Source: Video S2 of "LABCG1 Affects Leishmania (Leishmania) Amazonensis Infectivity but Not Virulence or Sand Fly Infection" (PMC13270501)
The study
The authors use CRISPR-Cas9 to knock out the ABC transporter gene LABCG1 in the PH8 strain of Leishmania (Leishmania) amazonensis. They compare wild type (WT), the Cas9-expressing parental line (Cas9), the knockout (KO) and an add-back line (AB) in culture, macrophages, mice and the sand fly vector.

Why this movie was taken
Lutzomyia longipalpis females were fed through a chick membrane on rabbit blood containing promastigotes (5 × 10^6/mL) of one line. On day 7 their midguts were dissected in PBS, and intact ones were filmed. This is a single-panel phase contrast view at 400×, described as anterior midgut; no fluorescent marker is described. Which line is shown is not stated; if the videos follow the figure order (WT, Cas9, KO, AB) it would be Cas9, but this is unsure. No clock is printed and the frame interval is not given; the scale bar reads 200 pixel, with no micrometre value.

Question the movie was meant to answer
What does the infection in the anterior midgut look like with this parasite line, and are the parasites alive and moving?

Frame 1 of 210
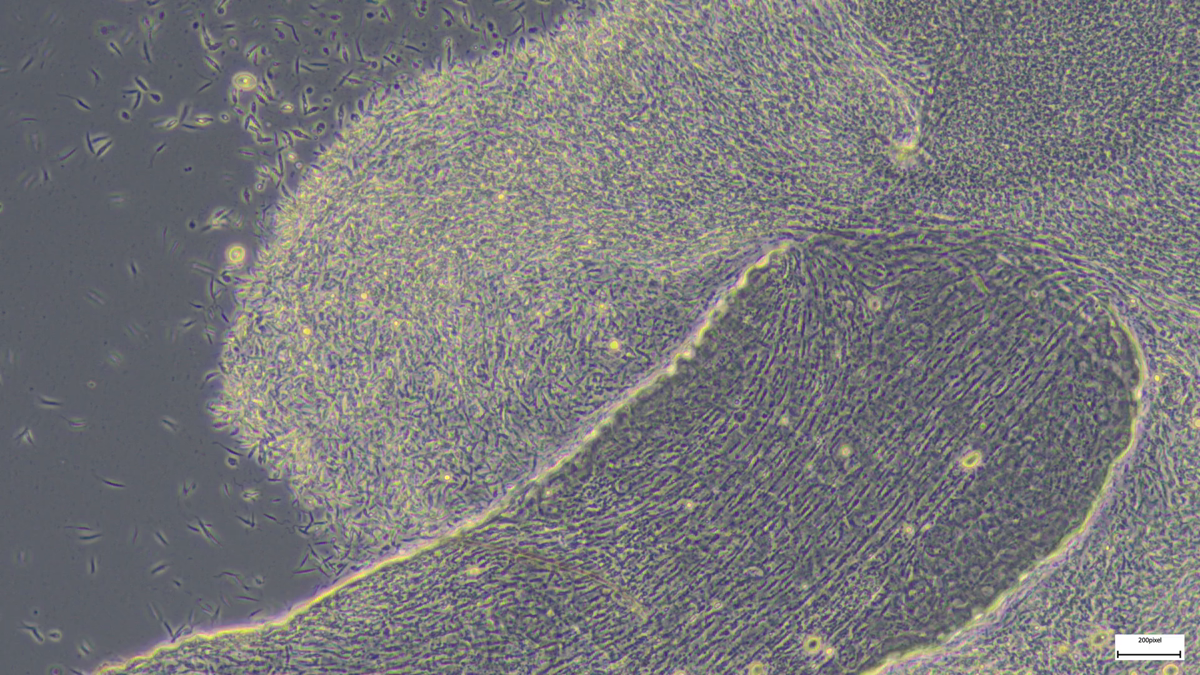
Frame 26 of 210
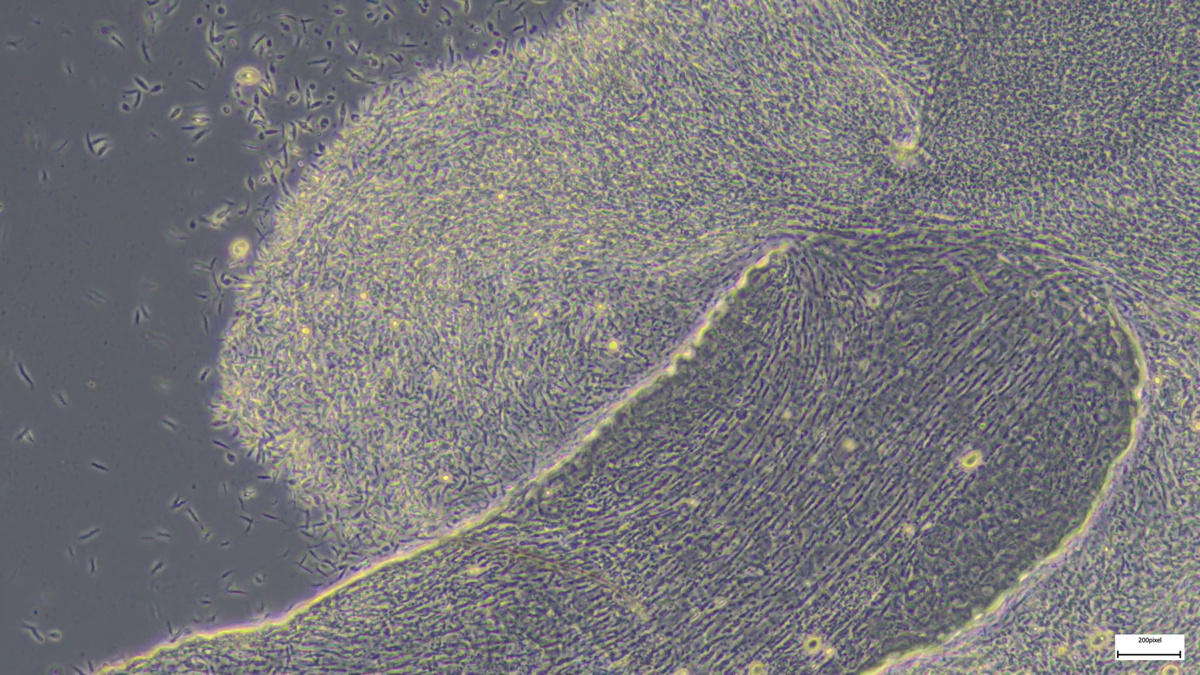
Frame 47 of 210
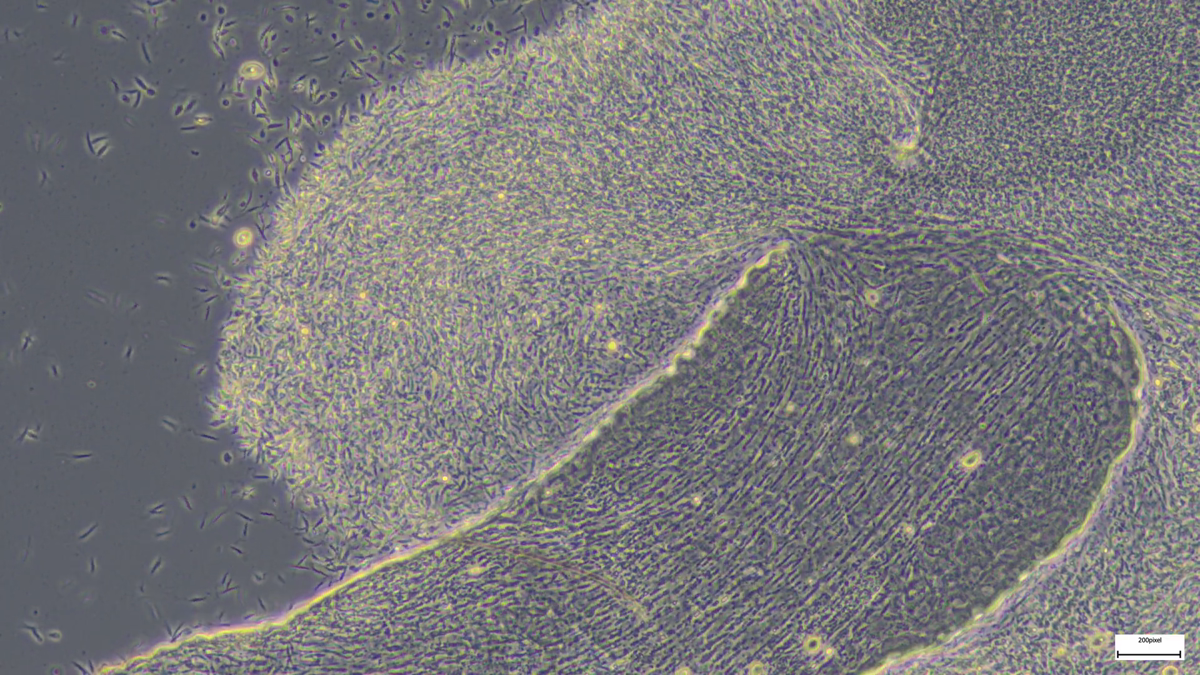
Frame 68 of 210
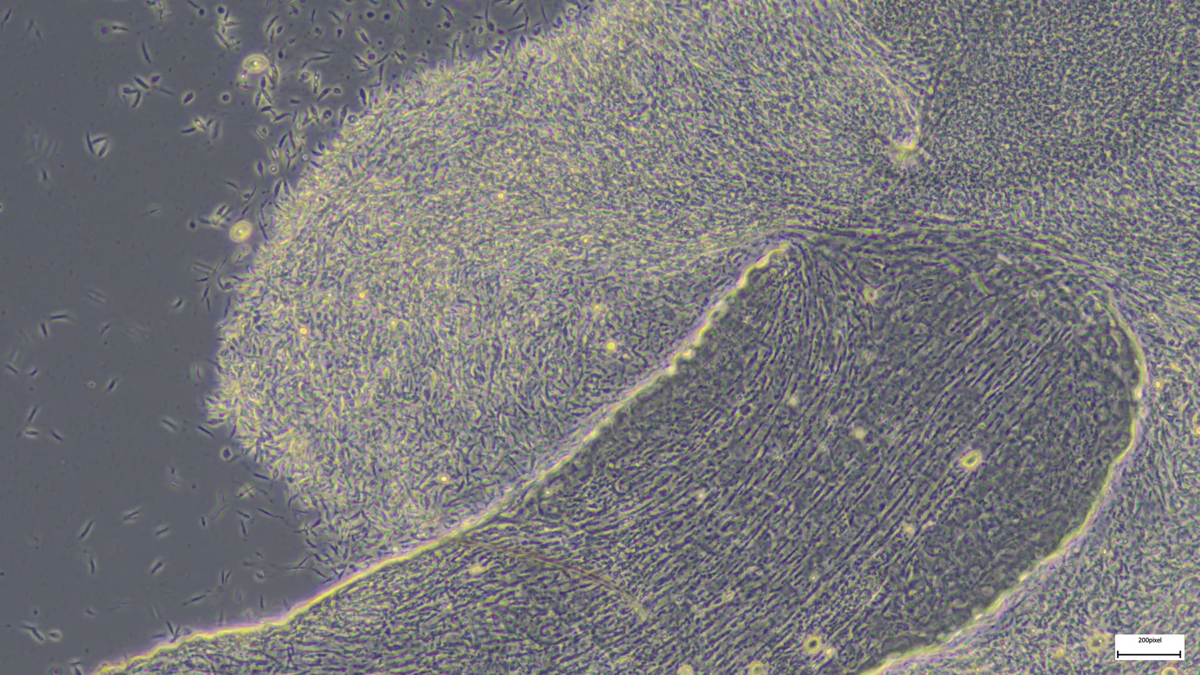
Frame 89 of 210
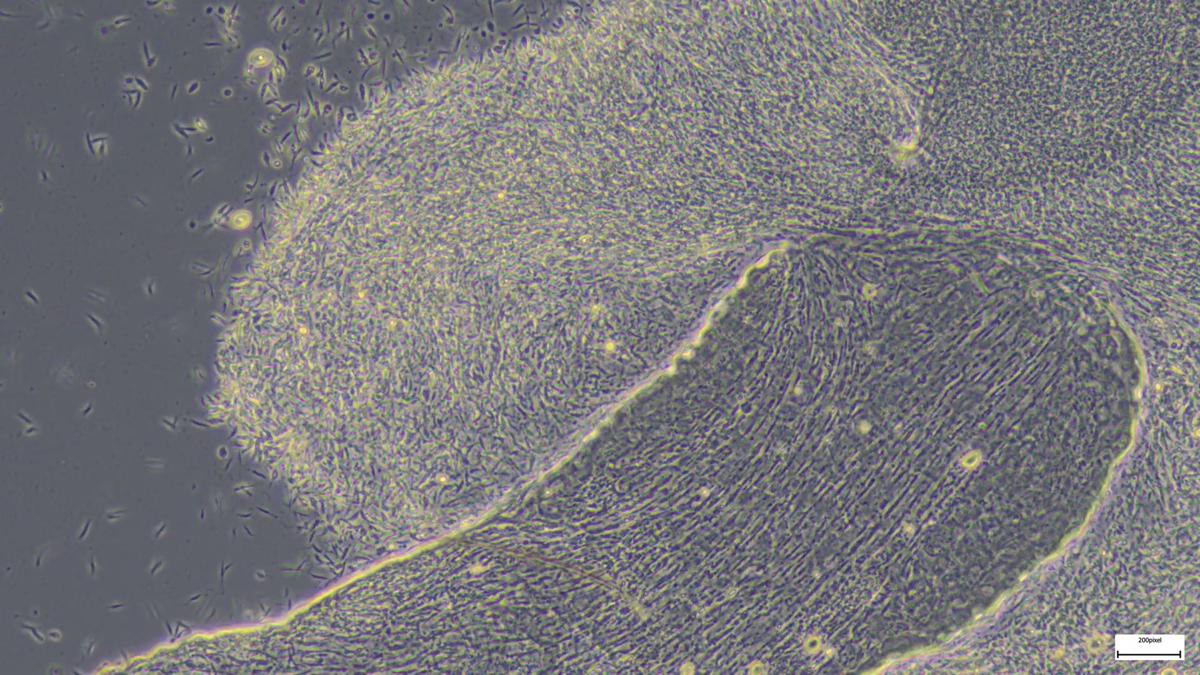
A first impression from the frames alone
Packed parasites flow beside a motionless packed region with no visible wall between them. Small refractile bodies in the streams leading to the end of the wall travel steadily (about three to four parasite body lengths in the fast streams). The large refractile body deeper toward the opposite wall, and a smaller one below it, stay almost fixed although only a few body lengths separate them from a moving one. No septum or wall is visible between them. A simple watery suspension would be expected to shear smoothly. A narrow transition would suggest a material that yields only above some stress, as a secreted proteophosphoglycan gel packed with cells might. In other work Leishmania makes such a gel in the fly's anterior gut. A yielding plug would matter for how a bite mobilises parasites. The fixed bodies could instead be stuck to the wall or glass, or lie at another depth.

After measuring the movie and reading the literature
Leaking gut: parasites stream past fixed material
In a dissected sand fly gut, packed Leishmania stream towards two openings past and underneath or over material that stays fixed, probably gut wall, and the speed pattern does not show a gel plug that yields only under force.

What cannot be tested comes first: this movie has no focus series, tissue stain, pressure or thickness, so the fixed material cannot be identified for certain and no yield stress can be inferred or ruled out.

Inside the walled lobe, elongated parasites stream side by side towards a gap at each wall end and spill out as jets. Core speed is 0.35-0.42 px per frame. Of nine refractile bodies followed in the lobe, four stay in place and five move, the fastest by five to seven parasite lengths. The large and small bodies named by the first reader are among the four. An earlier tracking of mine was misplaced by 20 px and is withdrawn.

The reader's reading, a motionless plug meeting a stream at a narrow yield boundary, is not supported. Speed falls gradually, then steeply over 24 px, then continues as a slow filament, reaching zero after about 112 px, or seven parasite lengths. The named bodies sit at a local minimum, with the fast stream on one side and creeping texture on the other. A flattened preparation can give steep edges beside fixed tissue with an ordinary fluid (inference).

Fixed material also overlaps the streams in projection. First-to-last-third correlation exceeds 0.35 in 65 of 68 stream windows, but in only 4 of 98 moving windows outside. One ring stays fixed in a stream of 0.50 px per frame. A still band follows both walls, at 15 of 15 positions sampled. Rounded outlines and a scalloped border suggest epithelium. I infer that most of the fixed material is gut wall.

Several measurements speak against me or do not help. Three of the four fixed bodies, both named ones included, lie where moving texture is slow, as a plug would also predict. The band is wide and uneven. Resting packed parasites are as quiet as the band and texture alignment does not decide. Stuck parasites could form the fixed layer. Faint creep would be missed.

Of three other movies, the knockout shows a stream beside still texture, the add-back does so partly, and the wild type does not. With one gut per line, this says nothing about genotype.

The paper reports a dense live mass in intact midguts and no flow in the passages, Figure 6 or supplement text I read. Packed, immobile-looking parasites in gel are already known (PMC2675784). What remains is a caution: this gut was leaking, and still regions in such movies need a focus series before being called a plug.

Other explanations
1. Plug of gel and parasites that yields above a stress (about 12%). For: plug parasites look immobile in place (PMC2675784); both named bodies lie in slow zones; the steep part of the fall is only 24 px; the KO stream is sharply bounded. Against: intermediate speeds and a slow filament beyond the bodies; the still band follows both walls (15 of 15). Untested: stress.
2. Parasites attached to epithelium or glass making up the fixed layer (about 14%). For: equal quietness to resting packed parasites. Against: weak; band texture is less aligned (anisotropy 0.10-0.21 at 4 points) than the stream (0.26-0.56 at 3), but resting packed parasites are also unaligned (0.02 at 1 point).
3. Ordinary stagnation between exits as main cause (about 3%). It may account for slow motion near (900,300), but not for a still band along both walls.
4. Drift, repeated frames or display fault (about 1%). Against: fixed and moving bodies coexist in the same frames (4 and 5 of 9). Difference spikes every 20-30 frames look like compression keyframes.

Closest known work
Nearest: PMC2675784 (opened by passage), a review: the plug is like a cell pellet in gel, cells look immobile in place, and the gel readily dissolves when dissected into culture medium, freeing motile cells. Same: packed immobile parasites in the gut. What is left as new: only a velocity map of a leaking gut, of little biological weight.
PMC1904410 (opened by passage): viscous gel-like plug blocks gut and mouthparts and changes feeding; no velocimetry.
PMC8396784 (opened by passage): micro-CT of the plug in Lu. longipalpis with L. mexicana; ethanol-preserved flies, no flow.
PMC2722086 (opened by passage): egestion scales with infection; no mechanics in the passages read.
Title and abstract searches for gel rheology and live flow in dissected guts gave no direct measurement; papers outside open access were not covered.

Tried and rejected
A check body tracking: wrong centres, withdrawn, replaced by a check. My first draft said the named bodies lie on the line of the slow filament; with right centres they lie 9-17 px from it, so this is withdrawn. Raw velocimetry underestimates stream speed where fixed detail is strong; mean-subtracted velocimetry used instead. Flicker and texture alignment failed to separate tissue from resting parasites. Templates drift with updating in weak cases ('left' body: 10 px by fixed template and by eye, 0 px by updated template).

